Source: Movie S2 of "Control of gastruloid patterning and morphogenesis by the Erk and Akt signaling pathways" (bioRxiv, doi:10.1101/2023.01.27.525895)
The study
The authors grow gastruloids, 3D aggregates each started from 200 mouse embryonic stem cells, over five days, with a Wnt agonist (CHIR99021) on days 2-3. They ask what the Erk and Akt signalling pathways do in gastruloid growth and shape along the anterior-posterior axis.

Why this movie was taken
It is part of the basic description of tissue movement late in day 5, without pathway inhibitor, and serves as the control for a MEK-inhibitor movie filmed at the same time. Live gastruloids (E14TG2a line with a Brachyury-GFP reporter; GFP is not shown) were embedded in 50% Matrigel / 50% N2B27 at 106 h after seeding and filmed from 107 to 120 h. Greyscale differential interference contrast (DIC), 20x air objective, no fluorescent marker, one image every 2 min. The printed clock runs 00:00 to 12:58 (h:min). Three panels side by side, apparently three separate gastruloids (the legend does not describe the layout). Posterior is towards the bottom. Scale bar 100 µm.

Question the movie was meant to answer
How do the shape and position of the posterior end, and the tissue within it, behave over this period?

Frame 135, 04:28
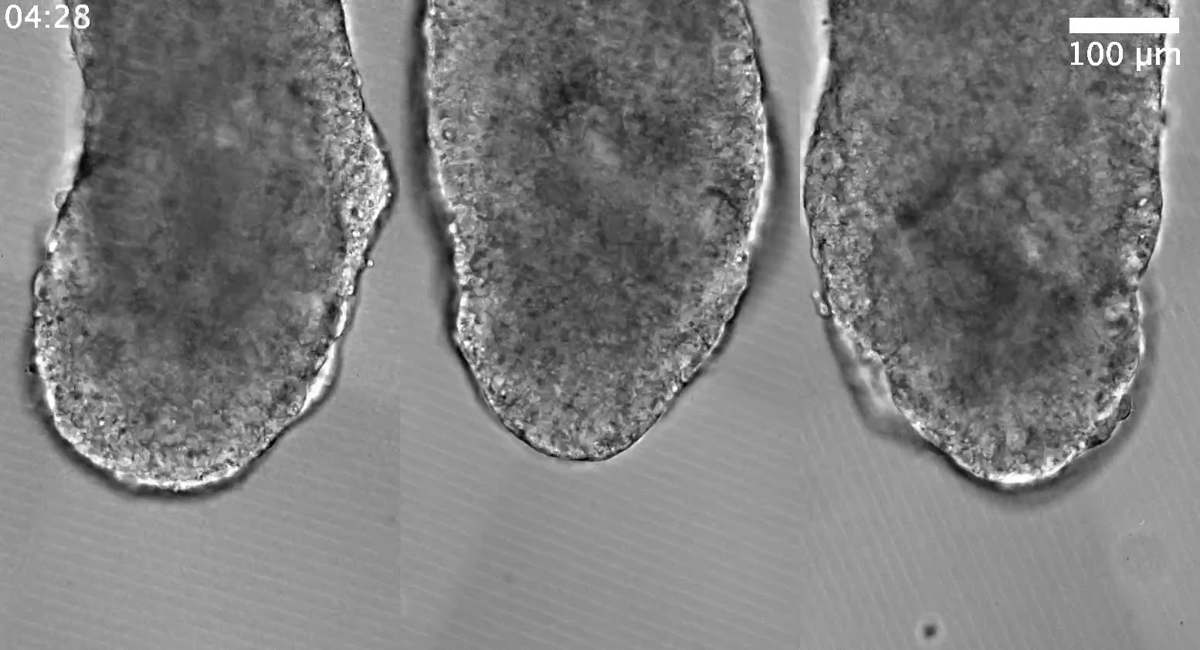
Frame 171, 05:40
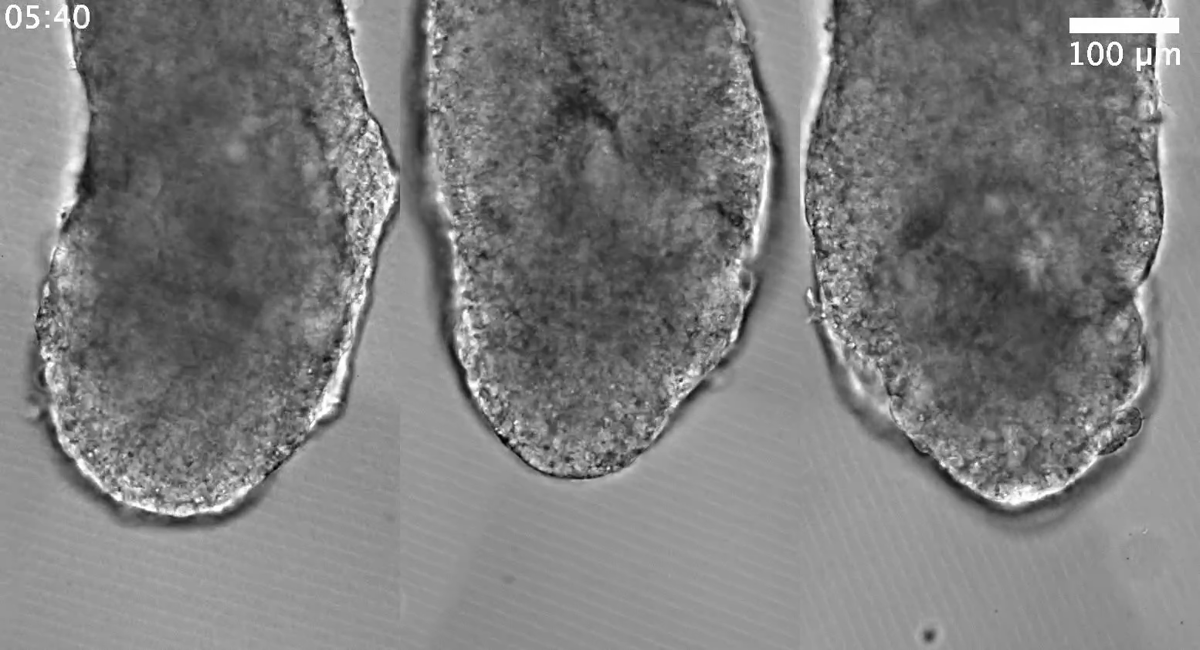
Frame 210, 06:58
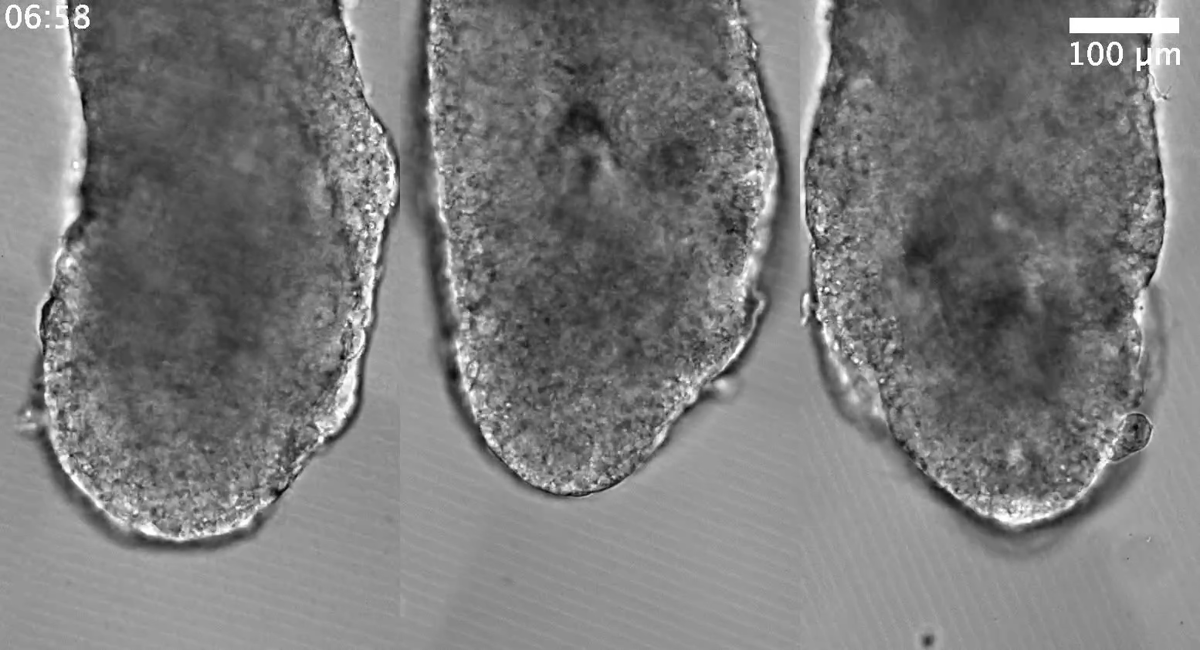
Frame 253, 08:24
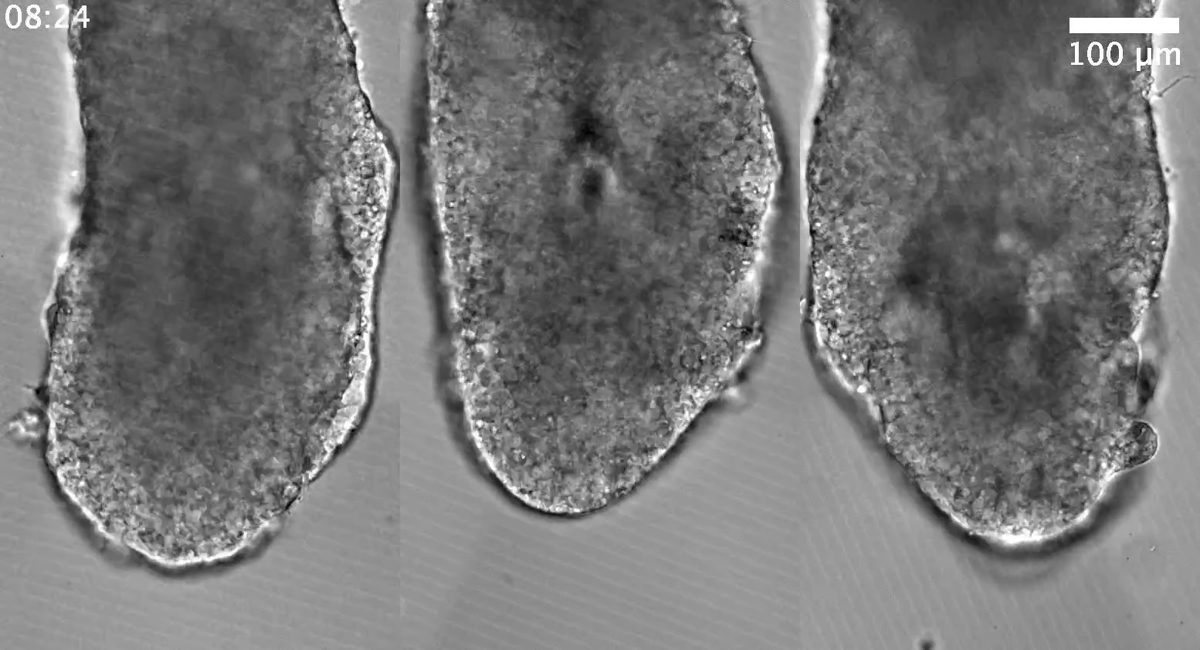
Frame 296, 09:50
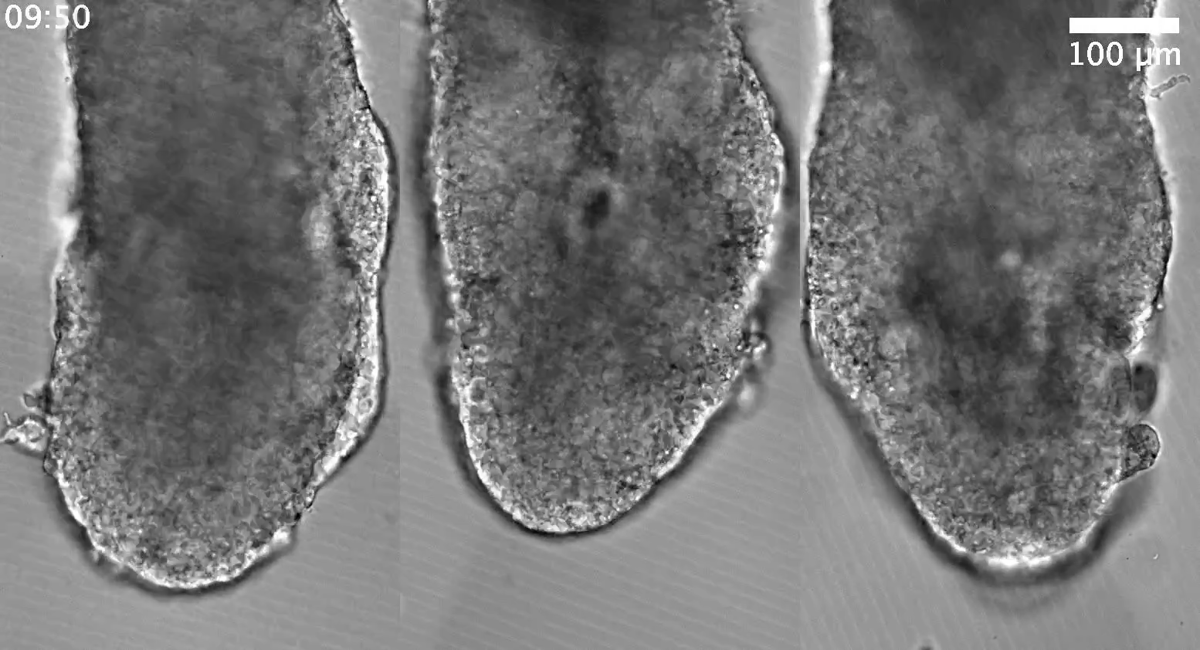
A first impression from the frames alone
A dark arch, then a spot, then an oval ring assemble stepwise in the middle core. Seen: a dark arch sharpens from about 04:26 to 05:54. A compact dark spot then appears just posterior to it by about 06:40, gains a pale rim by 08:24, and becomes an axially elongated oval ring. A new, wider dark arch caps the ring anteriorly by 11:50-12:58. The structure persists for hours while surrounding core texture changes within tens of minutes, so it is probably stable organised tissue and not a passing density. Known: mouse gastruloids in Matrigel can make neural-tube-like and gut-like epithelia. Inference: this may be the posterior end of a lumen forming or coming into view, with the ring as its wall and the arch as a tissue boundary. The ring could also be a fixed structure drifting into focus.

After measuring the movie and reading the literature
A ring appears inside one elongating mouse gastruloid
In one of three untreated mouse gastruloids, and in none of five others filmed by the same group, a dark spot with a pale rim appears inside at about 6 hours, lasts to the end and moves backwards with the growing tip; it looks like a small inner tube or cavity of a kind already known, but no test in this single-plane film can show that it is hollow.

What cannot be tested comes first: this film is single-plane DIC without markers, so it cannot show that the structure is hollow, what tissue it is, or whether it opened in place.

What is seen, in 1 of 3 control gastruloids and in 0 of 5 in the other two movies, is the described sequence. A dark arch sharpens on the midline, a spot appears behind it at about 6 h, a pale rim closes around the spot, and a wider arch later caps the ring. Rim-core contrast rises from about 15 to 46 grey levels between frames 168 and 192, and all eight rim sectors are brighter than the core from then on. One correction: a pale patch marks the site from frame 1 and is followed continuously, so it does not arise from nothing at 04:26.

The ring behaves as tissue. It stays 306-315 µm from the tip and moves at 10-13 µm/h, near the tip's 13.4, while tissue 64-78 µm to the side moves at under 2 µm/h. After onset its pattern is more persistent over 24 min (0.87-0.94) than that of flanks or tissue behind it (0.39-0.83); before onset it is not.

Several measurements limit the reading. Contrast falls late. Core growth, 30 x 18 to 48 x 27 µm, is not monotonic and partly depends on the threshold. The ring score stands out at frames 250-340 (37-50) but not at the start or end, and one MEKi core reached 38. Steady texture and the absence of a similarity drop at onset argue against a refocus or a quick slip through the plane, but slow entry remains as likely as opening in place.

The best explanation is an internal closed epithelial tube or rosette with a lumen (about 55%), perhaps endoderm. Such endodermal tubes were apparent in 61-78% of mouse gastruloids at 120 h, a lumen has been imaged in 3D, and endoderm is not present in all gastruloids. One in three is fewer than the published tubes would suggest, although one plane can miss them. A solid cluster remains possible (about 23%).

The source paper discusses cap, stalk, speed and adhesion domains; I found no inner ring in the passages read. Fig. S5 crops it out. Fig. 5B shows strand-like, partly looped E-cadherin in one fixed control, compatible with a tube but not evidence for this ring. I rate this a new case of a known kind.

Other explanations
1. Ready-made tube or cavity drifting or tilting slowly into the plane: about 50% for the TIMING alone, compatible with the best explanation. For: a narrow spot that widens is what a tapered end would give; contrast later falls. Against: steady texture, no similarity drop at onset, pale patch continuous from frame 1; none excludes it.
2. Solid cell cluster or pocket of dead cells: about 23%. For: dark core. Against: smooth rim, gradual oval growth.
3. Neural-tube-like lumen: about 15% (included in the tube reading by shape, not identity). For: Matrigel promotes neural tubes in mouse gastruloids; dark midline between paler flanks. Against: Matrigel added only at 106 h; no marker.
4. Optical effect of folds or a density boundary out of plane: about 7%. For: the arch changes form. Against: over 6 h of coherent transport.
5. Splice or global focus artefact: under 2%; no exceptional frame jump near onset except a moderately high one at frame 181 (6.8 grey levels; median 4.9), one of eight scattered through the movie.

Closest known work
Nearest: PMC10508693 (opened): internally located, typically closed FOXA2/SOX17/E-cadherin tube-like tracts in 60.8-78.3% of mouse gastruloids at 120 h. Same: position, shape, age. Differs: markers; the passages read do not follow a ring in live DIC. Left as new: only one unlabelled time course and the measured core-flank speed difference.
PMC13197165 (opened): 3D live nuclear imaging with nuclei lining a lumen in an ordinary mouse gastruloid, in a section on 72-96 h elongation. Differs: method, stage, no formation sequence in the passages read.
PMC9033300 (opened): E-cadherin islands flow and sort into an endoderm-like region by day 4. Likely precursor; earlier stage.
PMC9189523 (opened): filmed rosettes and lumina opening and merging in gastruloids with XEN cells; Geltrex gave fragmented epithelia in gastruloids. Different system.
PMC13623378 (opened): endoderm not in all gastruloids.
PMC11469962 (opened): cites Matrigel-induced neural tube and somites in mouse gastruloids.
PMC13752376 (opened): elongation on laminin, not close.
Beccari 2018, Vianello and Lutolf 2020, Veenvliet 2020 seen only as citations, not opened.

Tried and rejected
Ring score with 10 of 12 sectors was not specific (71 at a near-edge site). All-position search gave chains up to 210 frames at a MEKi edge region. Central-third comparison separates the ring only at mid-times. First tracker call failed on an argument; whole-pixel tracking was redone with subpixel matching. Spot tracking before frame 186 follows another minimum. Smoothness of the core was not used as evidence of fluid because deep texture is low anyway. Added after the check: co-moving similarity as a test for abrupt entry into the plane, which neither shows nor excludes slow entry; ring score in Movie 1; Fig. 5.

